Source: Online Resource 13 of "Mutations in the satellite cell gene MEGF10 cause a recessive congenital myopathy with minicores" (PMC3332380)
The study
The authors look for the gene behind an unexplained muscle disease in one family, using linkage analysis and whole genome sequencing. They then test the candidate, MEGF10, by knocking down its zebrafish counterpart, megf10, with four splice-blocking morpholinos (MO1 to MO4), each injected at several doses.

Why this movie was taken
It is one of a set of movies recording the appearance and movement of injected and control fish at 4 days post-fertilization. This one shows a group of fish injected with 12 ng of MO3, which targets the exon 8-intron 8 junction and was intended to make exon 8 be skipped. Uninjected fish and fish given a standard control morpholino are in other movies. Single greyscale view of many fish together; no fluorescent marker is described. Response to touch is part of the test. A scale bar is drawn at the left, but its value is not readable here; frame interval and duration are not stated.

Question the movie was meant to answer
What do fish given this morpholino look like at this age, and how, if at all, do they move on their own or when touched?

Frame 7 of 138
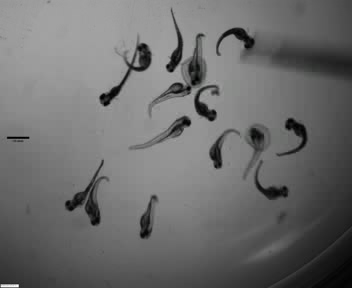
These are zebrafish larvae at 4 days, each a small test of whether trunk muscle can form and work when megf10 is reduced. Along each trunk and tail, segmental blocks of muscle fibres pull on the notochord. Touch normally excites sensory neurons, which drive hindbrain and spinal circuits and then motor neurons, giving a fast bend and a swim away. In other work, MEGF10 is a transmembrane receptor-like protein that keeps muscle satellite cells proliferating and restrains their differentiation. MO3 should disrupt splicing at exon 8, so the experiment asks whether body form and the touch response fail.

The group is already abnormal. Heads, pigmented eyes and tails have formed, but many bodies curve into a C or hook at the tail tip, where larvae of this age are normally straight; a few remain nearly straight, so severity varies. Several keep a bulging yolk. Two have the head and trunk inside a rounded transparent envelope with the tail outside, probably from incomplete hatching, though severe oedema could look similar. Weak muscle could hinder hatching, but general delay or morpholino toxicity could too. A probe lies at the head of one curved larva; a single frame cannot show whether it responds.

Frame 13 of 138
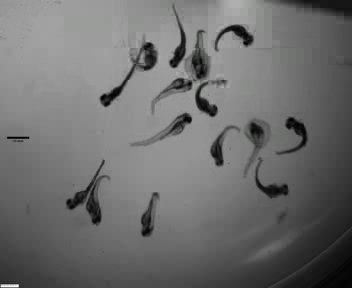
The larva beside the probe does not escape. While the probe lies at its head and after it is withdrawn, this larva keeps the same C-shaped bend and stays essentially in place, with no counter-bend or swim visible. In normal larvae of this age, an effective head touch usually triggers a fast bend and swimming within a fraction of a second. This fits a failed touch response, but firm contact is not certain, and a brief twitch could fall between frames. Failure could lie in muscle, motor circuits or touch sensing, or reflect general sickness.

The other larvae also keep their curves, which suggests fixed body deformity rather than passing contractions. Many shift slightly together, most noticeably in the upper part of the group, without tail beats, so the withdrawn probe probably stirred the water and carried them passively. The tails of the coiled larva and a central curved larva look altered, but compression blocks there prevent calling this active movement.

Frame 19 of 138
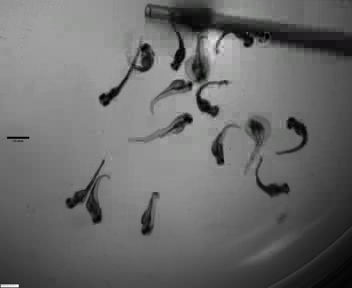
When the probe sweeps in over the uppermost larvae, none makes a clear escape. The straight-tailed larva and its neighbour in the envelope stay in place or shift very slightly away from it, with little change in posture, as if pushed by displaced water. The probe overlaps a tail and a C-shaped trunk, but it may be above them, so contact is uncertain and a response may yet follow.

Before this, no larva can be seen swimming, but one picture is held until the probe reappears, so the stillness is no test of spontaneous swimming. Normal larvae at 4 days also rest between bouts.

The central larva's tail looks longer than before but ends in a beaded line that is probably partly compression, so it cannot be read as either a held posture or a beat. Its trunk curve persists. Lasting curvature suggests altered trunk structure, but cannot separate muscle failure from general toxicity.

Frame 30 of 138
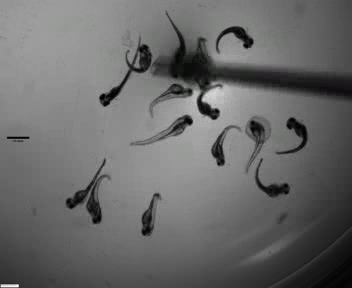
The larvae still make no escape in the one new view of the probe brought down directly over the heads and front trunks of the straight-tailed larva and its neighbour in the envelope. Neither is seen bending or swimming. That picture is then held, so it does not show that they stayed unresponsive while the probe remained. The enveloped larva has moved only slightly, in the direction the probe travelled, as expected if it was pushed or carried by water. Head touch at this age normally drives a fast turn through hindbrain escape neurons, so a true failure would point to sensing, motor output or muscle contraction. However, the probe looks out of focus and hides both heads, so contact and small twitches remain uncertain.

The uppermost C-shaped larva, now uncovered, keeps its curve, and distant larvae hold their postures too. This strengthens the case for fixed deformity, though not for a muscle-specific cause. The central larva's tail now looks shorter and curled at the tip, which is probably its true form.

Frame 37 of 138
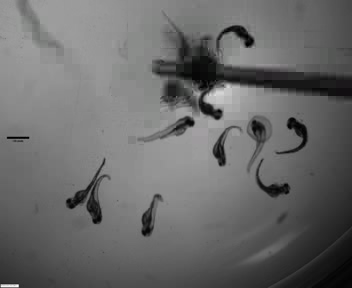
At least one larva is now probably swimming away fast, so trunk muscle can still work in some of these fish. The nearly straight larva and the coiled one beside it, just beyond the probe tip, have left their places. A long, faint streak, longer than a resting larva, reaches the edge of the view on that side, pointing away from the probe. Its smear does not sharpen while the still larvae do, so it is a body moving during the exposure. The loose transparent fragment that lay beside the pair has shifted only about a fifth of a body length, and not along the streak, so the probe's wake alone is an unlikely cause. The nearly straight larva, mildest in form, is the likelier swimmer, though the identity and any contact are not resolved.

The pale bent larva beneath the probe is replaced by a smeared, dark body, so another larva is moving or being pushed there. Before this, the probe lifted and exposed the straight-tailed larva and the enveloped one in unchanged postures, so neither had fled; both are now partly covered again.

Farther away, larvae keep their curves and shift only slightly, probably passively. Motor ability therefore seems to vary between larvae, as body shape does.

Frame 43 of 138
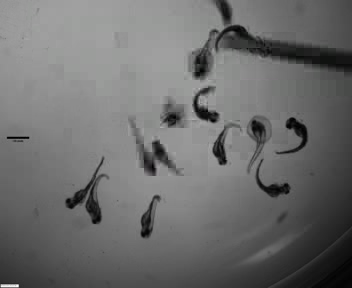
Several larvae near the probe are now in motion, and one has probably left the view. Fourteen larvae can be counted where fifteen lay, and the fast streak has gone, as expected if that larva swam out, although one could still be hidden under the probe. A compact body between the central larva and the newly arrived pair shows its tail in several directions around a dark centre, which fits a bent larva spinning by trunk contraction. Two bodies beside it are less smeared, and another larva has reached the top of the group beyond the uppermost C-shaped one. Their identities cannot be traced. Because these bodies stay smeared while neighbours sharpen, the blur is real movement, but the probe crossed this area and may have pushed or touched some of them.

The central larva still has a strong C-shape, and the uppermost one keeps its curve with the probe across its head, though contact is unproven. Larvae farther away barely change, which supports fixed deformity there and shows no spread of swimming through the group.

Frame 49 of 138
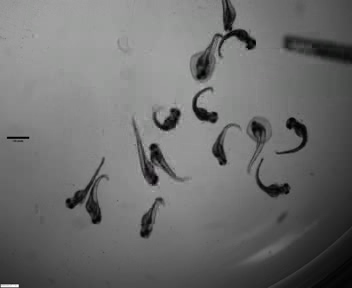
The spinning larva has come to rest as a tightly bent body with its tail curled in a C, so its bout was brief. A bent trunk beating its tail would turn on the spot, which fits the earlier smear around a fixed centre. Its two neighbours also sharpen into a nearly straight body and one with a bent tail tip. They have stopped too, though pushing by the probe could have contributed to their travel.

With the probe withdrawn there are still only fourteen larvae in view, so the missing one was not hidden beneath it and has very probably swum or been swept out. Untreated larvae of this age leave just as abruptly when touched.

The uppermost C-shaped larva, by contrast, gives no visible escape. Its uncovered head and trunk form the same curve in nearly the same place. The retained posture fits failed sensing, motor drive or contraction, but contact remains unproven, and the stillness beforehand is one held picture. Such different outcomes among neighbours suggest that impairment, like body curvature, varies between larvae.

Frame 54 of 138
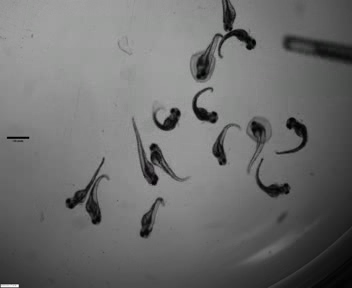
Nothing new about movement can be read here, because one picture is held throughout. It does not show whether any larva kept still after the probe withdrew, and adds nothing to the case for paralysis.

The clearer view does strengthen the reading of body form. The coiled larva's thin tail bends into a C, with a faint halo that is probably left over from its earlier blur, while its neighbours range from nearly straight to hooked at the tip. Such graded curvature probably reflects abnormal axial growth or muscle, or general morpholino toxicity. A thin, empty, transparent fragment lies apart from the group, close to where the coiled larva and its nearly straight neighbour first lay. It may be shed chorion, which would fit late hatching alongside the two larvae still in envelopes, but its origin is not shown.

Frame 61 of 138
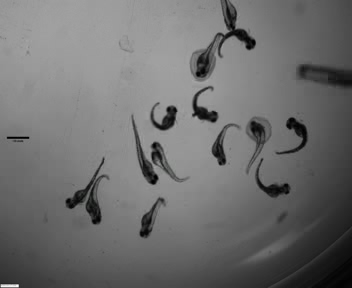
No larva makes a visible swim or strong bend, even though the probe is changing position, so the stillness is no longer just a held image. The probe stays clear of every body, so this interval tests spontaneous movement, not touch. The larvae on the far side keep their curves and places, which fits weak motor output, but the interval is short and normal larvae pause between bouts too.

Nearer the middle, the coiled larva and its straight and hooked neighbours shift slightly as the probe pulls back, then settle, more like drift in stirred water than tail beating. The central C-shaped larva now shows a small projection from its trunk, perhaps a fin, part of the yolk exposed by a slight roll, or debris stuck to it; a weak twitch could also roll it.

The coiled larva's tail rests as an open C. Its axis is strongly bent, but that does not identify muscle as the cause.

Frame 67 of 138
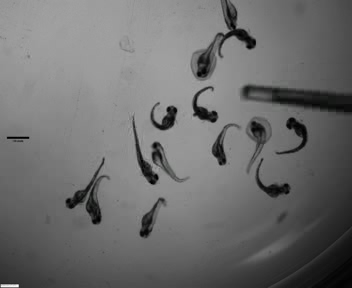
The larvae again neither swim nor bend on their own. Every trunk keeps its curve while the probe hangs clear of the group, then the probe advances abruptly into the open water beside the central C-shaped larva and above the second enveloped one. It stops short of every body, so this is not yet a touch test. Its approach could push water over the lateral line, whose hair cells can trigger a startle in normal larvae, but no startle shows here. The approach appears only at the very end, so a response could still follow. The still period may also be partly a held image, which makes it weak evidence for paralysis.

The upper enveloped larva and the nearly straight one near the middle shift by a hair at most, without a tail beat, as drifting bodies would. The projection on the central larva's trunk persists, which favours a fin or yolk edge over a passing twitch.

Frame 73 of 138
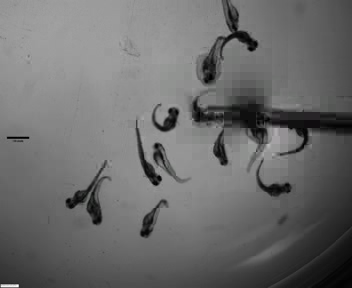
The larvae still show no clear escape as the probe drives in across three of them. It now covers the heads of the central C-shaped larva, the second enveloped one and the curved larva beside it. The curved larva's exposed trunk and tail keep the same bend, and the enveloped larva's tail still trails outward, with no whole-body turn away. The central larva's trunk, however, is smeared beyond its former edge, so it is probably moving, either pushed by the probe or beginning to contract. The sweep comes only at the very end and contact is unproven, so a twitch or slightly later response could be missed.

Several neighbours, including the upper enveloped larva and the nearly straight one, shift a little in roughly the same direction without changing shape. The lifeless transparent fragment moves with them, which argues for water flow rather than muscle-driven swimming.

Before the sweep, one picture was held, so the absence of a startle to the probe's last approach says little about sensory or muscle function.

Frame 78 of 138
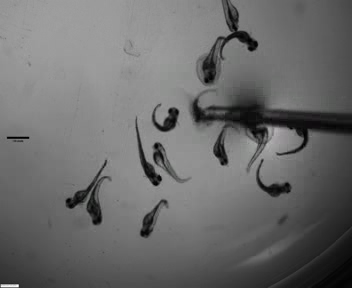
No response can be judged while the probe lies across the central group, because one picture is held throughout. A late escape is therefore not excluded, and the interval adds nothing to the case for paralysis.

The sharper view does separate still larvae from a moving one. The second enveloped larva's tail trails straight out of its envelope with a clean outline, and the curved larva behind it holds a crisp bend. The central C-shaped larva's trunk and tail stay smeared, so it was probably in motion when the picture was taken, pushed by the probe or driven by its own trunk muscle; the picture cannot say which.

The small larva beneath the probe has its tail tip bent over right at the probe's edge. If the probe is touching it, the stimulus is at the tail, which in normal larvae usually drives a forward swim through spinal sensory neurons rather than the turn that head touch evokes. Neither is seen, but contact remains unproven.

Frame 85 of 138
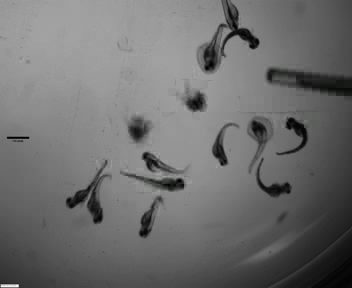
Three larvae are now moving, and at least two are probably contracting their trunk muscle. As the probe lifts away, the central C-shaped larva shows its tail in several overlapping positions, then becomes a smeared, compact body about a third of a body length from its old place. The coiled larva becomes a similar smear and has moved more than half the length of a straight larva. The nearly straight larva has its tail fanned out, then rests turned by roughly 55 degrees. These bodies stay smeared while their neighbours are crisp, so each was moving while the picture was taken. Strongly bent larvae would tend to spin rather than swim forward when they beat their tails.

The probe's wake is a weaker explanation, since the light, lifeless fragment drifts only about a tenth of a body length. The hooked larva beside the straight one also turns, but without a tail fan, and may have been pushed. The movement follows directly after the probe lay over the central larva, so touch or stirred water probably provoked it.

The second enveloped larva and the curved one beside it emerge from under the probe with unchanged posture and place, and the small larva at its edge keeps its bent tail. So any preserved response is uneven.

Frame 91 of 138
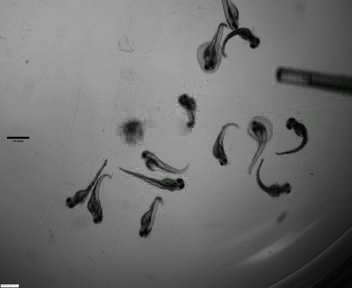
Two larvae are probably moving under their own muscle power, turning in tight circles rather than escaping. The central larva and the coiled one stay smeared, with faint tail images fanned around a compact body, while their neighbours are crisp. Then the central larva resolves with its head and curled tail swung round to a new orientation, and the coiled one is still blurred and slightly displaced. The probe is well clear, and the larvae between it and this pair hold their places, so its wake cannot readily explain the motion. Only one new picture comes in this interval, so the rate of turning cannot be measured.

Motor circuits and trunk muscle are therefore not wholly lost in these two; a bent body axis would probably turn each tail beat into spinning. The straight larva that had turned beside them lies still again, and the far larvae do not respond, so movement varies between individuals.

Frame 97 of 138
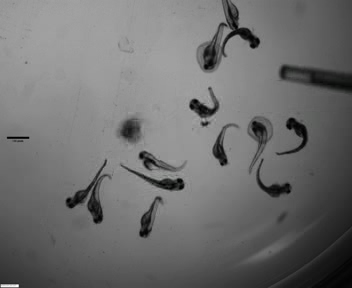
The central larva still has working trunk muscle. With the probe well clear, its head moves on and its tail swings from trailing on one side of the body to the opposite side, ending in a sharp bend. The motionless larvae just beyond it make a probe wake an unlikely cause. Contraction of the segmental muscle on one side probably drove this bend, so its motor neurons can still excite at least some fibres. Yet it gains well under a body length, probably because a curved axis turns thrust into rotation. Its bout began just after the probe covered its head, so this may be a prolonged touch response, although spontaneous swimming is possible.

The coiled larva stays blurred almost in place, as expected if it is spinning faster than the frames resolve. Its two nearest neighbours shift slightly without bending, perhaps stirred by it. Only the last frame is new, so speed cannot be judged. The speck now beside the central larva is probably loose debris, perhaps the dark knob seen at its tail just before; nothing shows that it is shed tissue. The remaining larvae stay still, so impairment looks uneven.

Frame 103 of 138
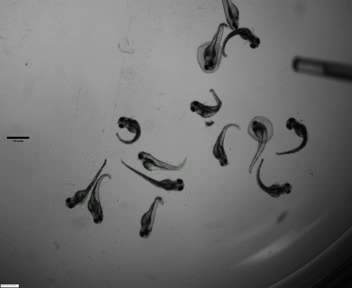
The coiled larva has probably ended or paused its spinning bout, since the blur is replaced by a crisp body with paired eyes and a tail curling back toward the head. It has barely travelled since the last view, which supports a real turning movement in which the bent trunk converts muscle force into rotation instead of forward swimming. Its curl is probably its resting deformity, though one sharp view cannot exclude a held contraction. The picture was almost frozen until this change, so neither the length of the bout nor its beat rate can be judged.

The central larva shifts only slightly and keeps its tail hooked, so its vigorous bending has subsided too. Brief bouts followed by rest occur in normal larvae, so stopping does not by itself show muscle fatigue. The other larvae hold their curves while the probe withdraws without touching any of them, so this tests no touch response. The speck beside the central larva persists and shifts slightly, as loose debris would.

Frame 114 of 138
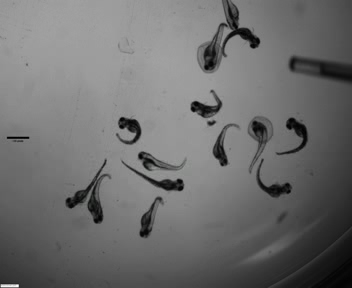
No larva swims or bends over this interval, and the two that had been turning stay at rest. The coiled larva keeps its tail curled back toward its head and the central larva keeps its sharp tail hook, each shifting by a hair at most. The picture does refresh once, with a small movement of the probe, so this is not wholly a held image. Because both curls outlast the bouts, they are more likely resting deformities of the trunk axis than sustained contractions, which makes a lasting one-sided muscle spasm less likely.

The probe touches nothing, so only spontaneous movement is tested, and a short pause would be normal at this age. The speck beside the central larva drifts slightly while the larva barely moves, which supports loose debris in gently moving water. The stillness therefore says little about strength: muscle that probably worked moments ago is simply not being driven now.

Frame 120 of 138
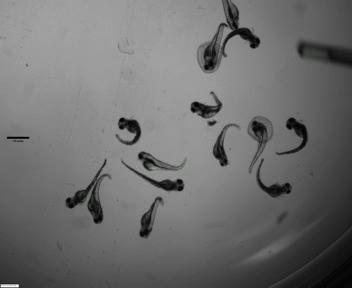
The larvae stay at rest: none swims, bends or changes posture as the probe backs a little farther away. The coiled and central larvae, which had probably been turning earlier, keep their curled and hooked tails, and the far C-shaped larvae and both enveloped ones hold their outlines. At most the central larva and the speck beside it shift by a hair, too little to call a muscle contraction.

The probe touches no larva, so this is another test of spontaneous movement only. The picture refreshes once, early on, and then looks held, so the rest may be shorter than it seems and could be a normal pause between swim bouts. It therefore says little more about muscle strength. The unchanged curves through another rest do fit a fixed deformity of the trunk axis, which could come from abnormal muscle or from general morpholino toxicity.

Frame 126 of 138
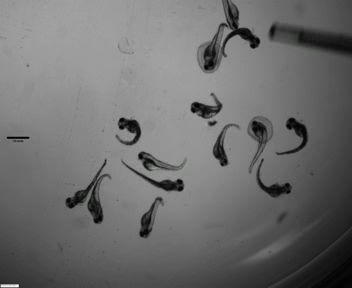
The larvae remain at rest, and the uppermost C-shaped larva does not startle when the probe jumps to within about a head's width of its head. Its trunk holds the same arc. Its enveloped neighbour and the bent larvae farther off also keep their postures, and the central and coiled larvae start no new bout.

The probe stops short of the skin, so the touch-sensing neurons of the head are still untested. In normal larvae a sudden rush of water can excite lateral-line hair cells or the ear and trigger a startle, but the flow here may have been too weak, since even the loose speck by the central larva hardly moves.

The advance is a single early step, after which the picture looks held, so a later response is not excluded. This silence therefore cannot distinguish weak muscle or failed motor drive from an inadequate stimulus.

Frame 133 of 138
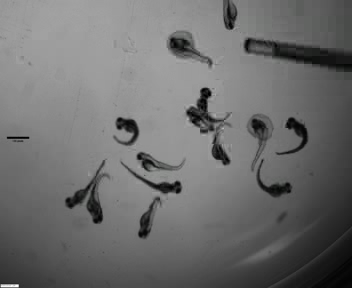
The uppermost C-shaped larva and its enveloped neighbour are displaced together when the probe returns, and passive pushing is the likelier cause. Both stay put while the probe first withdraws, so the earlier approach drew no delayed startle. Then, in one step, the probe appears where the C-shaped larva's head and trunk had been. That larva has probably become the body now lying across the central larva, more than a body length away. The enveloped larva has moved and swung round, its tail tip still hooked.

The enveloped larva can hardly swim well with its trunk confined, so its matching displacement favours contact or water flow. The C-shaped larva's head faces back toward its starting place, whereas a swimmer normally travels head first, although a bent larva could have spun. The journey was not recorded and compression blends the overlapping bodies, so an escape driven by trunk muscle remains possible. The larvae farther away shift slightly at most, without bending.

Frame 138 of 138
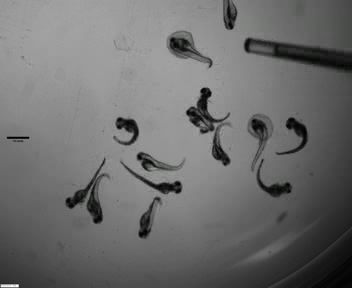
Nothing new about movement can be read in these last frames, because one picture is held to the end. It says nothing more about endurance or paralysis.

The sharper view shows the displaced larva as a separate body lying against the compact central larva. Its trunk still sweeps into a curved tail, so it has kept a bent axis after being moved, which fits lasting deformity better than a passing contraction. The clearer outline does not reveal whether it swam or was pushed there.

Overall, these injected larvae show variable curvature, retained yolk in several and two probably incomplete hatchings. Movement is uneven. One larva, probably a nearly straight one, very likely swam out of view, two bent ones probably spun almost on the spot, and most gave no visible response. This argues against complete paralysis and for ineffective swimming in the bent larvae. Reduced megf10 could impair muscle, but this movie alone cannot separate that from faulty motor drive, general delay or morpholino toxicity; the control and other-dose movies are needed.

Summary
Zebrafish larvae swim when sensory neurons excite hindbrain and spinal circuits, motor neurons and segmental trunk muscle. In other work, Megf10 loss reduces satellite cell proliferation and migration and impairs muscle regeneration [PMC7780119]. The clock is unreadable, so times are frame numbers. The picture changes only every sixth frame, so stillness between changes shows nothing.

From frame 7, the injected larvae range from nearly straight to C-shaped. Several keep bulging yolk, and two have head and trunk inside a transparent envelope. Most hold these shapes to frame 138, which suggests lasting deformity. The probe stirs the upper group at frames 7–36 without a visible escape. At frame 37 two larvae leave their places and a fast streak reaches the edge; from frame 43 fourteen larvae remain of fifteen, so one, probably nearly straight, very likely swam away. At frames 43–48 a bent larva spins, and it is at rest from frame 49.

After the probe covers the central group (frames 73–78), the central and coiled larvae probably contract trunk muscle and turn almost on the spot from about frame 79 to 97; a nearly straight larva fans its tail and turns briefly. All rest by 103. Near frame 133, a C-shaped larva and its enveloped neighbour are displaced together, probably passively.

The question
The movie answers partly. Appearance is fairly clear: frames 7, 103 and 138 show variable axial curvature, retained yolk and probably incomplete hatching in two larvae, whereas untreated and control-morpholino larvae in the companion movies are straight. Movement is uneven. Most larvae neither swim spontaneously nor visibly escape when the probe covers or approaches them, but contact is never certain, and control larvae also rest until touched. One larva very likely left the view (frames 37–43), as touched controls do, and two bent larvae probably spin without travelling far (frames 43–48, 79–97). So paralysis is not complete, and swimming in bent larvae looks ineffective. These movements come while the probe is among the larvae or just after, so touch or stirred water probably provoked them. The movie cannot show that muscle, or megf10 loss specifically, is responsible; rescue and a splicing check are needed.

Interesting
1. Body form may set the kind of movement. Strongly bent larvae spin on the spot, while the one that left was probably nearly straight; yet other straight and bent larvae lie still, so motor loss may be partly separate from shape. A larva given another megf10 morpholino, in a companion movie, also rotates without travelling. Confidence is moderate for the spinning and low for the link with shape. High-speed video of single, measured touches, with muscle birefringence and motor nerve recording in the same larvae, would test this.

2. Two larvae probably remain half-hatched, with tails free, and a thin fragment present from frame 7 resembles shed chorion. Hatching needs enzyme released from hatching gland cells together with the larva's own movements [PMC5412296], so weak movement, poor enzyme release or general delay could explain this; oedema is an alternative for the envelopes. Confidence is moderate. Removing the envelope by hand, checking hatching gland enzymes and comparing hatching times with controls would separate these.

3. Several larvae appear to rest on their sides, with yolk in profile (frames 7, 103). Normal larvae of this age usually hold upright, so balance, swim bladder inflation or postural muscle may be impaired. Confidence is low at this resolution. Side-view imaging, tilt tests and rescue with morpholino-resistant megf10 mRNA would help.

